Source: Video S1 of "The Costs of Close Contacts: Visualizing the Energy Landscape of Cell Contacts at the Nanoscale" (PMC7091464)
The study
The authors track single quantum dots (QDots), used as probes of known size, around and inside contacts that Jurkat T cells expressing rat CD48 form with a supported lipid bilayer carrying adhesion "spacer" proteins.

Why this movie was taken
It is a control for QDots touching cells without a specific partner. Cells sit in a bath of streptavidin-coated QDots (500 nM) and are imaged around their midplane with a highly inclined light sheet. Left, labelled Q525: fluorescence of QDot 525, shown in blue. Right, labelled WL: apparently a white-light view of the cells, which looks the same in the first and last frames. The printed clock runs from 0 to 49.90 s, about 0.1 s per distinct frame; the text instead gives 10 ms exposure and 20 s acquisition. Scale bar 10 µm.

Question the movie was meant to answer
Do QDots in solution bind nonspecifically to the cells, even briefly, and how often?

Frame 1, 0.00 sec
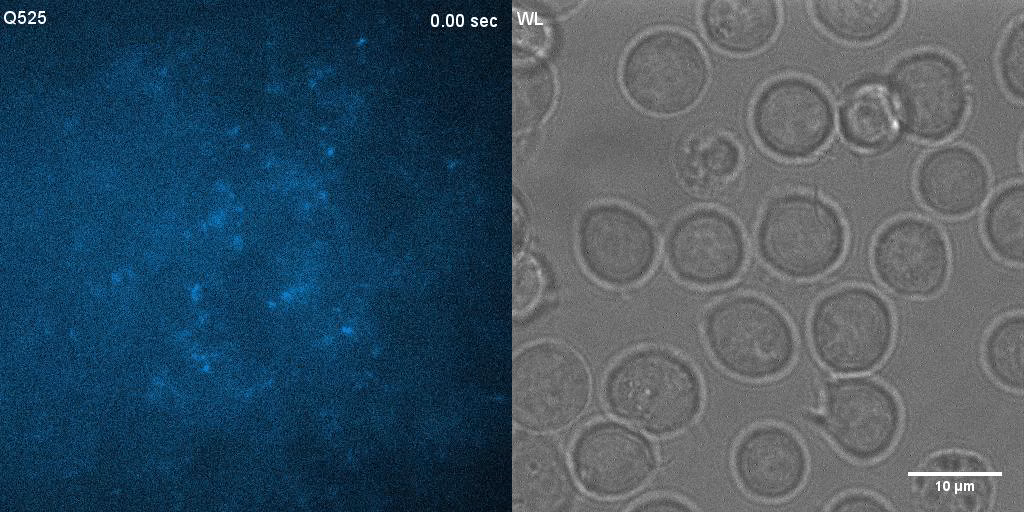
The system is a set of Jurkat T cells bathed in streptavidin-coated quantum dots. The cells express rat CD48, which in the wider study adheres to spacer proteins on a lipid bilayer, where QDots of known size report access to the contact. That readout requires that the membrane and its glycocalyx do not hold QDots by themselves. Here the QDots have no designed partner, so any capture would be nonspecific, for example through charge or sticky debris.

At 500 nM, each cubic micrometre of solution holds roughly 300 QDots. A free QDot, typically 15–20 nm wide (PMC5595841), probably diffuses about a micrometre within 10 ms, so free QDots should merge into haze, while a bound one should persist as a compact spot.

The white-light view shows mostly rounded cells about 8–10 µm wide, one with a pointed protrusion and a shrunken, granular one that is probably dying. These outlines do not line up with the QDot signal. The haze is slightly thinner in about a dozen rounded areas 4–8 µm wide, as it should be where cells exclude QDots, and these lie elsewhere. The cells' positions are therefore better read from the QDot-free areas. Several compact spots stand out; they could be captured QDots, aggregates or chance crowding. Dwell time will tell.

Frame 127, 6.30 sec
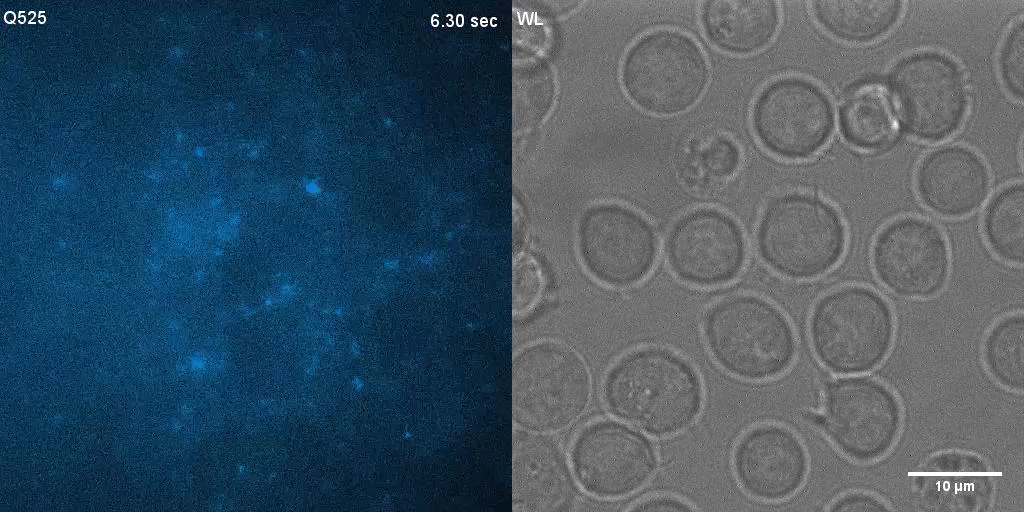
QDots diffuse between the T cells but not through them. Over these six seconds the haze stays 4–13% thinner in about a dozen rounded areas, while the white-light outlines show no such thinning, so the QDot-free areas are taken as the cells. They include a pair of large cells about 6 µm apart, a chain of three smaller touching cells, and several single cells. The white-light view is unchanged, probably a still.

Almost every compact spot is replaced by one elsewhere within about a second, and no cell gains a rim. Against haze from hundreds of QDots per cubic micrometre, spots this distinct are probably small clusters crossing the light sheet, which move more slowly than single dots.

Two sites look different. At the flank of one single cell, a spot appears at about 3.4 s, shifts by roughly half a micrometre by 4.5 s and then hardly moves. In the crevice where two cells of the chain meet, a spot recurs nearly in place from 5.1 s. Free clusters would wander by micrometres, so both are probably QDots caught by a membrane or wedged against one.

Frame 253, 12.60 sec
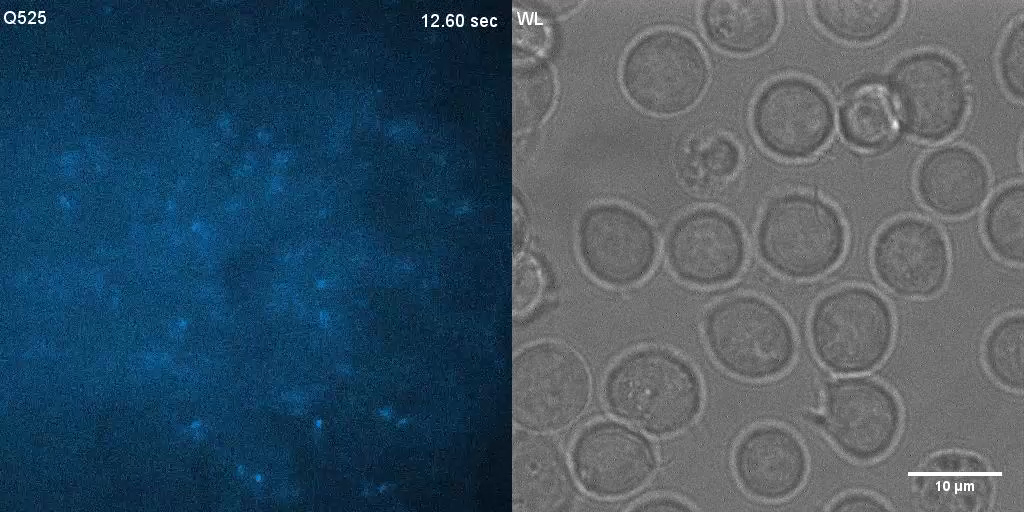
A T cell captures QDots in a single step. At 10.5 s a bright spot appears within one 0.1 s frame at the flank of the cell that already holds one, about 2 µm from the first spot, and then stays within about 0.1 µm in every view to 12.60 s. Instant arrival at full brightness followed by immobility is what binding of a QDot or small cluster would look like. An autofluorescent granule would not switch on in this way, although a bound QDot leaving a dark, blinking state could.

The first spot on that flank holds its place throughout, apart from a dark gap of a few tenths of a second before 7.9 s, as blinking or slight axial movement would allow. The spot in the crevice of the chain stays until 9.2 s and returns only briefly around 10.5–11.1 s, so QDots were held there for about 4 s.

Elsewhere spots turn over within a second. A very bright aggregate drifts past the margin of a small outer cell between 8.2 and 9.0 s and is not held. No cell gains a rim, so nonspecific binding remains sparse.

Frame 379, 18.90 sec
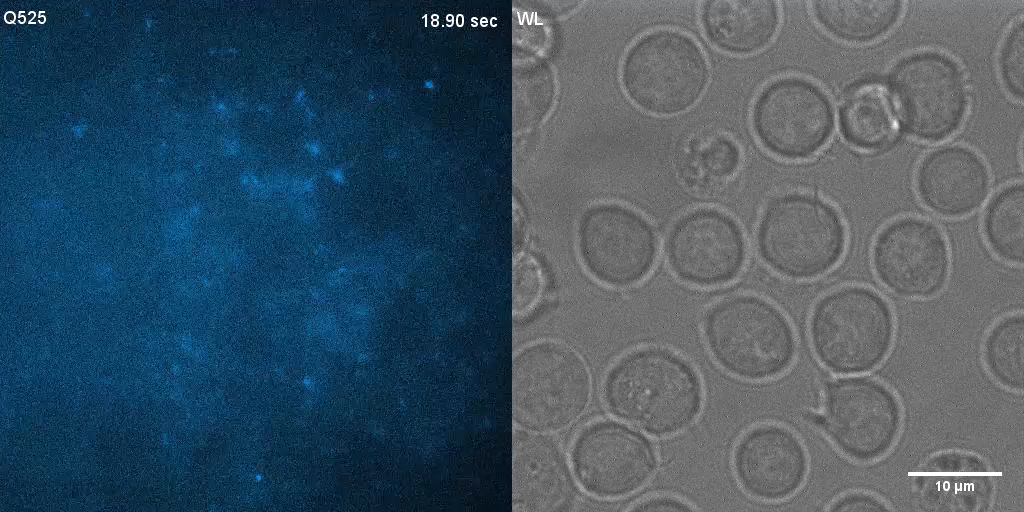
Two QDot spots are now held on the flank of one T cell. The one that arrived at 10.5 s stays within about 0.1 µm in every view, and the older one 2 µm away is present almost throughout, dropping out only at 18.90 s. Free clusters would have travelled many micrometres in six seconds, so this is retention. The cell's outline is indistinct here: one spot lies near its margin and the other slightly inside it, so the QDots could sit on membrane above or below the midplane.

The larger of the paired cells meets an aggregate without keeping it. From 14.6 to 16.7 s, bright signal recurs along its outer flank, within about 2–3 µm and often at the margin itself, then lies over 2 µm away by 16.80 s. If it is one object, this looks like weak contact or repeated collisions with a slow particle rather than firm binding.

Short bands that form from 16.80 to 18.90 s lie in the bright medium beside the chain, not along a cell margin, so they give no sign of clusters sliding on membrane. Most cell surfaces still show no lasting capture.

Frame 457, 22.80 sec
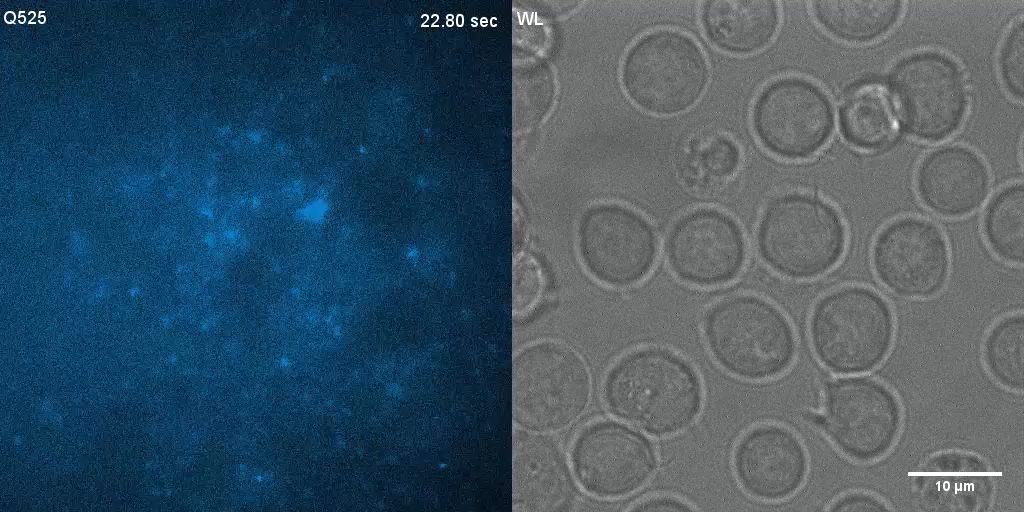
The flank-spot cell keeps both QDot spots. The brighter one is in place in every view to 22.80 s, and the other returns at 19.2 s in its old position and stays, as trapped QDots that blink or move slightly in depth would do.

Aggregates pass other cells without stopping. Between 19.6 and 20.6 s one wanders near the outer side of the larger paired cell, mostly about 2 µm clear of its margin, and moves by up to 2 µm between views, so it is probably drifting slowly and not in contact. Another, if one object, comes into view beside a small single cell at about 21.0 s, lingers there for a few tenths of a second, skirts the first cell of the chain at 22.0 s about 1 µm from its margin and lies just beyond that cell's flank at 22.80 s. It covers nearly 10 µm in under two seconds, so brushing the membranes did not hold it.

A spot appears at the rim of the outlying cell beyond the paired cells at 22.6 s; this arrival is too recent to call binding. No cell has gained a rim.

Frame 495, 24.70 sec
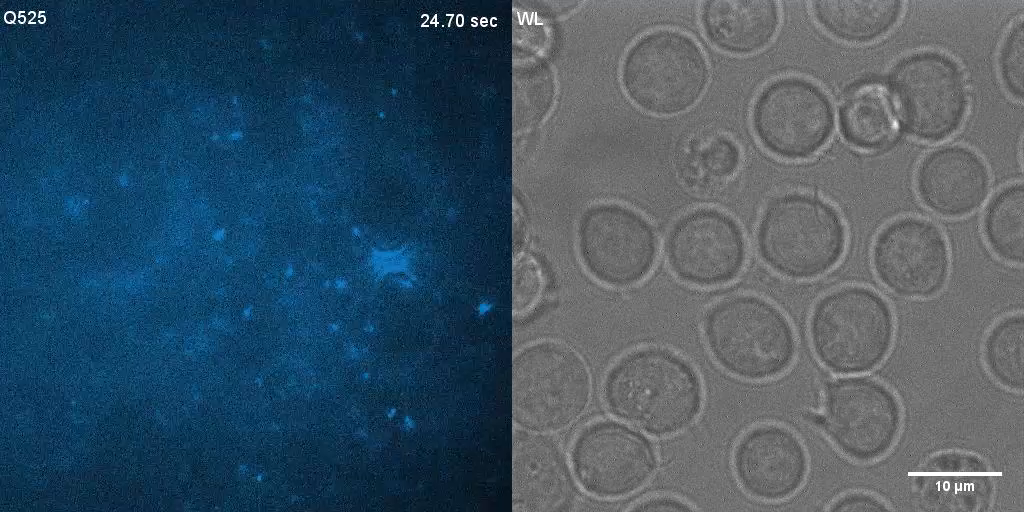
A second T cell now seems to hold QDots. The spot at the rim of the outlying cell, which arrived at 22.6 s, recurs within a few tenths of a micrometre in most views to 24.70 s. A further spot settles at 23.2 s where no cell is resolved; it could be stuck to a cell outside the light sheet or to debris. On the flank-spot cell both spots stay, the brighter one disappearing only around 23.3–23.4 s before returning in place, as blinking would look.

The aggregate beside the first cell of the chain moved only about 1 µm by 23.0 s and was gone by 23.4 s, so any touch was brief. A bright cluster wanders from beside the smaller paired cell at 23.5 s to a small outer cell by 24.1 s, in steps of about 1–2 µm. Such steps imply diffusion of a few µm²/s, fitting a cluster of 0.1–0.2 µm. From 24.1 to 24.7 s it returns to nearly the same place about 1.5 µm outside that cell's margin, with one excursion: loose contact or chance, but not firm attachment.

A large aggregate now lies in the gap between the paired cells; it is new and untested.

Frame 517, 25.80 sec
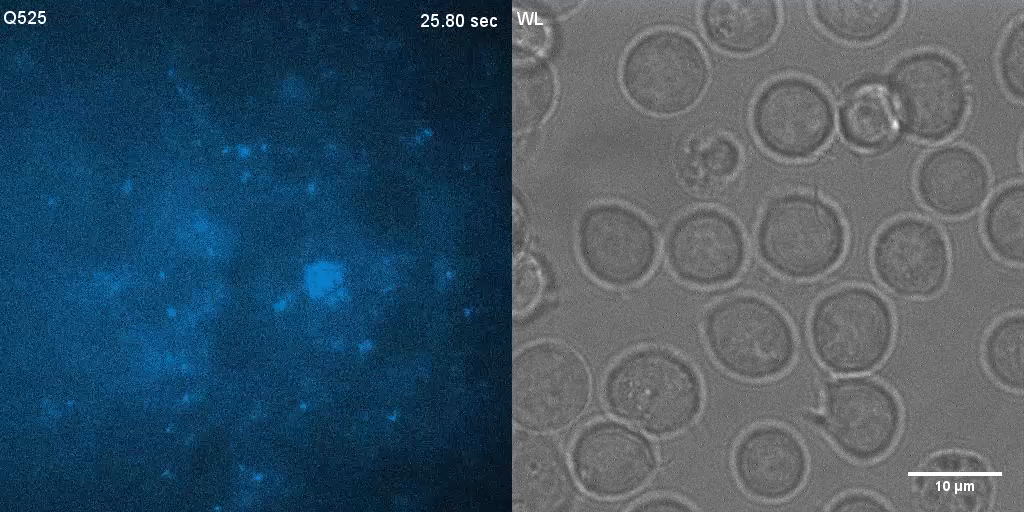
The large QDot aggregate drifts through the gap between the paired T cells without touching either. It starts about midway between them, slows within about 1 µm around 25.1–25.4 s while still roughly 4 µm from both margins, reaches the mouth of the gap by 25.6 s and continues 3–4 µm into open medium toward the chain by 25.80 s, seen on the way at 25.7 s. The slowing is therefore ordinary diffusion and not a pause on a membrane. Its image changes from a broad, spiky patch to a compact spot and broadens again, so it is probably also moving through the focal plane.

The captured QDots behave differently. The flank-spot cell keeps both its spots within about 0.2 µm in every view or nearly so, and the spot at the rim of the outlying cell brightens in place. The spot with no resolved cell beside it also recurs in place. Contrast between these sites and an aggregate crossing several micrometres in the same second is the clearest sign that they are held.

No cell gains a rim.

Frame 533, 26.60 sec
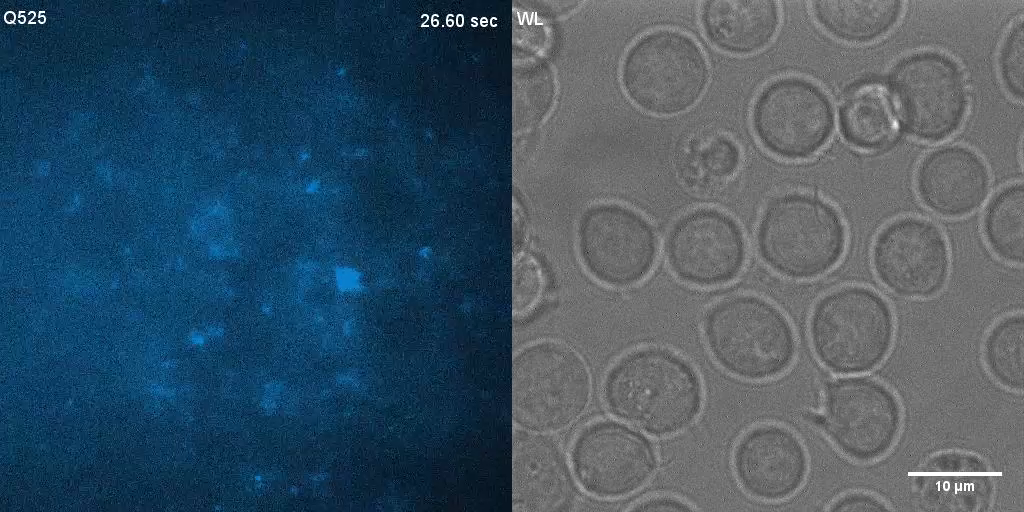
A captured QDot spot is lost from the flank-spot cell in one step. The older of its two spots, in place for over 20 s with only short gaps, disappears between 26.1 and 26.2 s. So abrupt a loss fits release of a single bound object or a switch to a dark state; return to the same place would favour the latter. The brighter spot beside it stays within about 0.2 µm in every view, and the rim spot on the outlying cell persists too, so the focal plane has not shifted.

The large aggregate is still wandering freely, in open medium about 4–6 µm from the nearest cells, and most of its motion is axial. Its image spreads from about 4 µm at 25.80 s to a faint disc roughly 9 µm wide at 26.2 s, then shrinks to a compact patch under 3 µm by 26.60 s. QDots in a clump could hardly scatter and reassemble that fast, so this is best read as one aggregate leaving the focal plane and returning.

The diffuse ring that forms beside the chain also lies in medium and is probably another defocused cluster. No cell gains a rim.

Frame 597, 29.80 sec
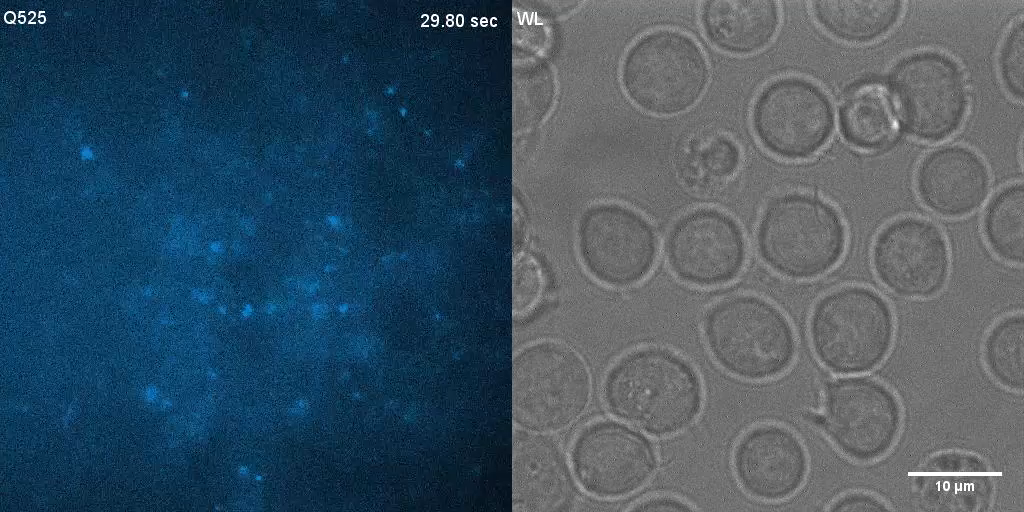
The flank-spot cell has two QDot spots again. The one lost at 26.2 s returns at 28.9 s within about 0.2 µm of its old place and is bright at 29.80 s. Return to the same point favours QDots that stayed bound while dark or out of focus, although a sticky patch catching a new one is possible. Its brighter companion, 2 µm away, never left.

The rim spot on the outlying cell persists in most views. The spot with no resolved cell beside it fades after 28.3 s.

The large aggregate stays free. It expands from a compact patch to a ringed disc about 7 µm wide at 27.2 s and a bright one at 27.6 s, as a single clump out of focus would. Only haze remains at 28.2 s, an irregular patch returns at 28.8 s, and none is recognisable by 29.80 s. If this is one object it stayed within about 3 µm sideways, as slow diffusion of a large particle in open medium explains without any help from membranes.

A row of compact spots across the chain and the medium beside it is new, and may be chance alignment.

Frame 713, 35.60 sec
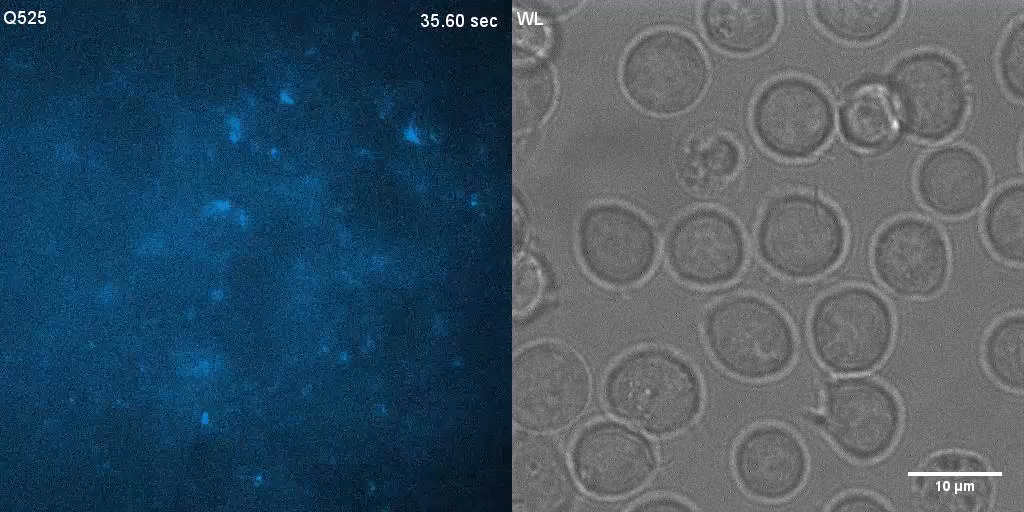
A large QDot aggregate lingers against a T cell without staying. From about 33.1 to 34.9 s bright signal recurs at or just outside the margin of the larger paired cell, on the side facing the outlying cell, within about 1 µm in most views; by 35.5 s bright signal lies about 3 µm away, nearer the outlying cell. If it is one object, it kept close to the membrane for nearly two seconds while still shifting by about 1 µm between views, so weak contact or repeated collision is likelier than firm attachment.

The flank-spot cell keeps its brighter spot in every view. The other one flickers after 31.4 s and is gone by about 33 s, so QDots were held there for most of thirty seconds.

The rim spot on the outlying cell drops out after 30.3 s, shows briefly around 31–32 s and is back by 33.4 s within about 1 µm, now slightly further along the margin. Bound QDots sliding with the membrane, or a new arrival at a sticky patch, would both fit. The spot with no resolved cell beside it returns from 33.9 s. The row of spots over the chain had gone by 30.80 s. No cell has a rim.

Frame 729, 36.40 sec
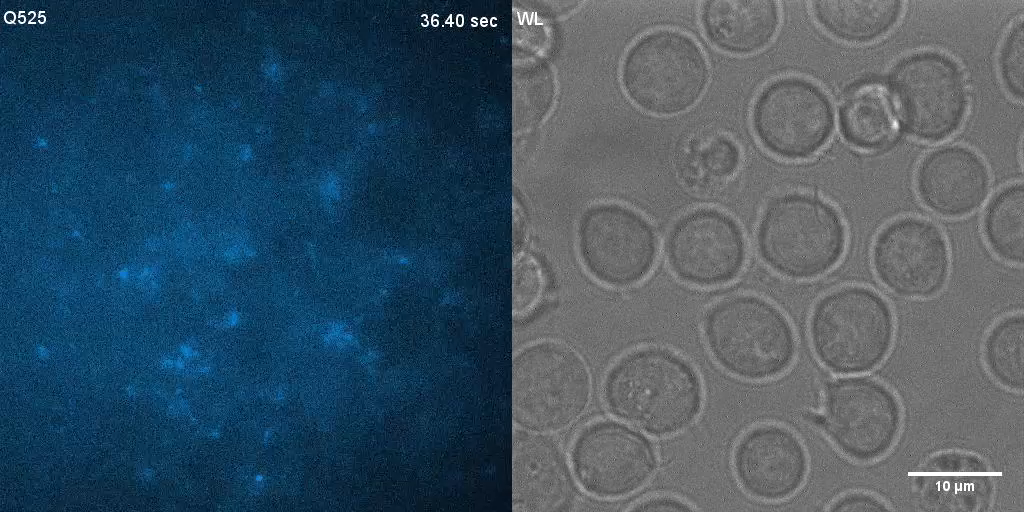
The newly arrived QDot aggregates are not captured by the T cells beside them. One, about 1 µm outside the margin of a small single cell, stays within about 1 µm until 35.80 s and is gone by 36.00 s. Another, between the outlying cell and the larger paired cell, fades after 35.70 s. Aggregates drifting out of the sheet would look like this, although touches of tenths of a second remain possible.

The flank-spot cell behaves differently: its retained spot is in place in every view. The rim spot on the outlying cell is also in place until 36.2 s and is missing at 36.40 s. A faint spot begins to recur from about 36.0 s at the margin of the flank-spot cell's neighbour, too weakly yet to separate capture from passage.

Signal beside the chain and to the inner side of the smaller paired cell recurs but roams by several micrometres through open medium, where spots come and go most often. This favours passing clusters over binding.

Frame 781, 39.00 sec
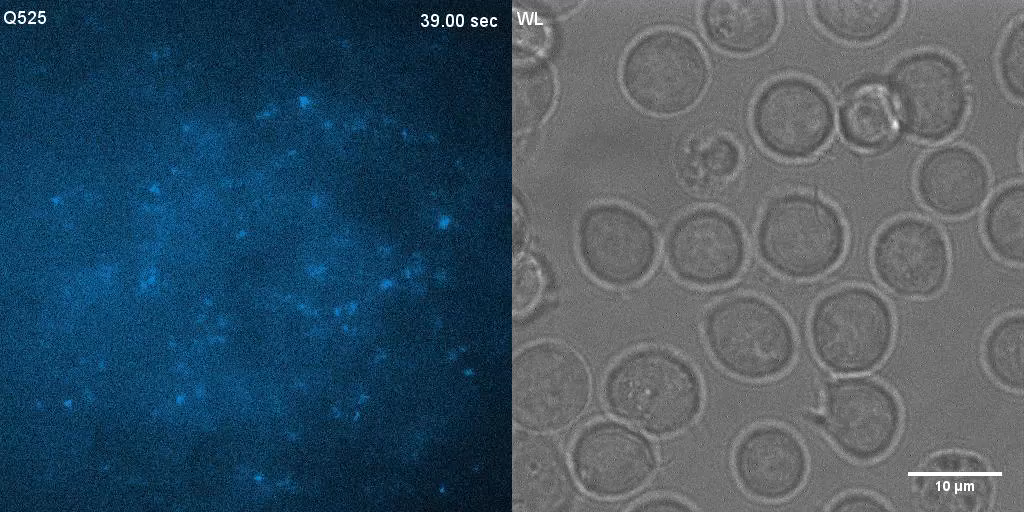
Another site begins to hold QDots. At 36.7 s a large aggregate arrives in the gap between the paired T cells, and from then on a textured patch roughly 2–3 µm wide stays within about a micrometre in most views. It lies 1–2 µm outside the margin of the larger cell, so it could be stuck to a protrusion or to membrane above or below the light sheet, which would also explain its blurred look. A free cluster would have moved several micrometres by 39.00 s.

The rim spot on the outlying cell returns from 37.4 s and is steady. The faint spot at the margin of the flank-spot cell's neighbour becomes regular from about 37.8 s, and the spot with no resolved cell beside it brightens in place. The flank-spot cell's own spot never moves.

A different aggregate wanders through medium. It stays within 1–2 µm around 37.1–37.9 s, well away from any resolved cell, then travels about 5 µm by 38.70 s. Slow motion for almost a second can therefore occur without a cell, a warning against reading every pause as contact. No cell has a rim.

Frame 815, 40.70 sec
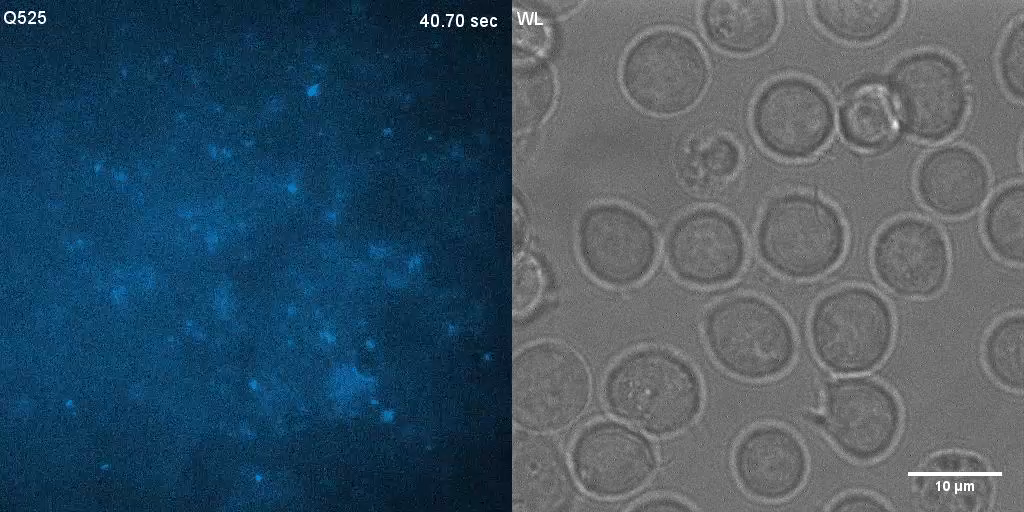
Several sites on or near the T cells now hold QDots at once. The flank-spot cell's spot is in place in every view, the rim spot on the outlying cell stays within about 0.3 µm, and a spot at the margin of the flank-spot cell's neighbour keeps its position to within about 0.2 µm. The spot with no resolved cell beside it is at its brightest and motionless. The textured patch in the gap between the paired cells also recurs within about a micrometre, so it is not a passing cluster. All are far too still for free clusters, and those at cell margins are in the place expected for binding to membrane. Spots that brighten gradually, as at the neighbour's margin, may be gathering QDots or moving into focus.

Aggregates elsewhere keep wandering. The one in medium near a small single cell shifts by 1–3 µm between views and is not clearly held, although objects cannot always be told apart there. A broad patch beyond the smaller paired cell is absent at 40.40 s, so at 40.70 s it is probably a newly arrived, defocused aggregate, about 4 µm clear of that cell. No rim forms.

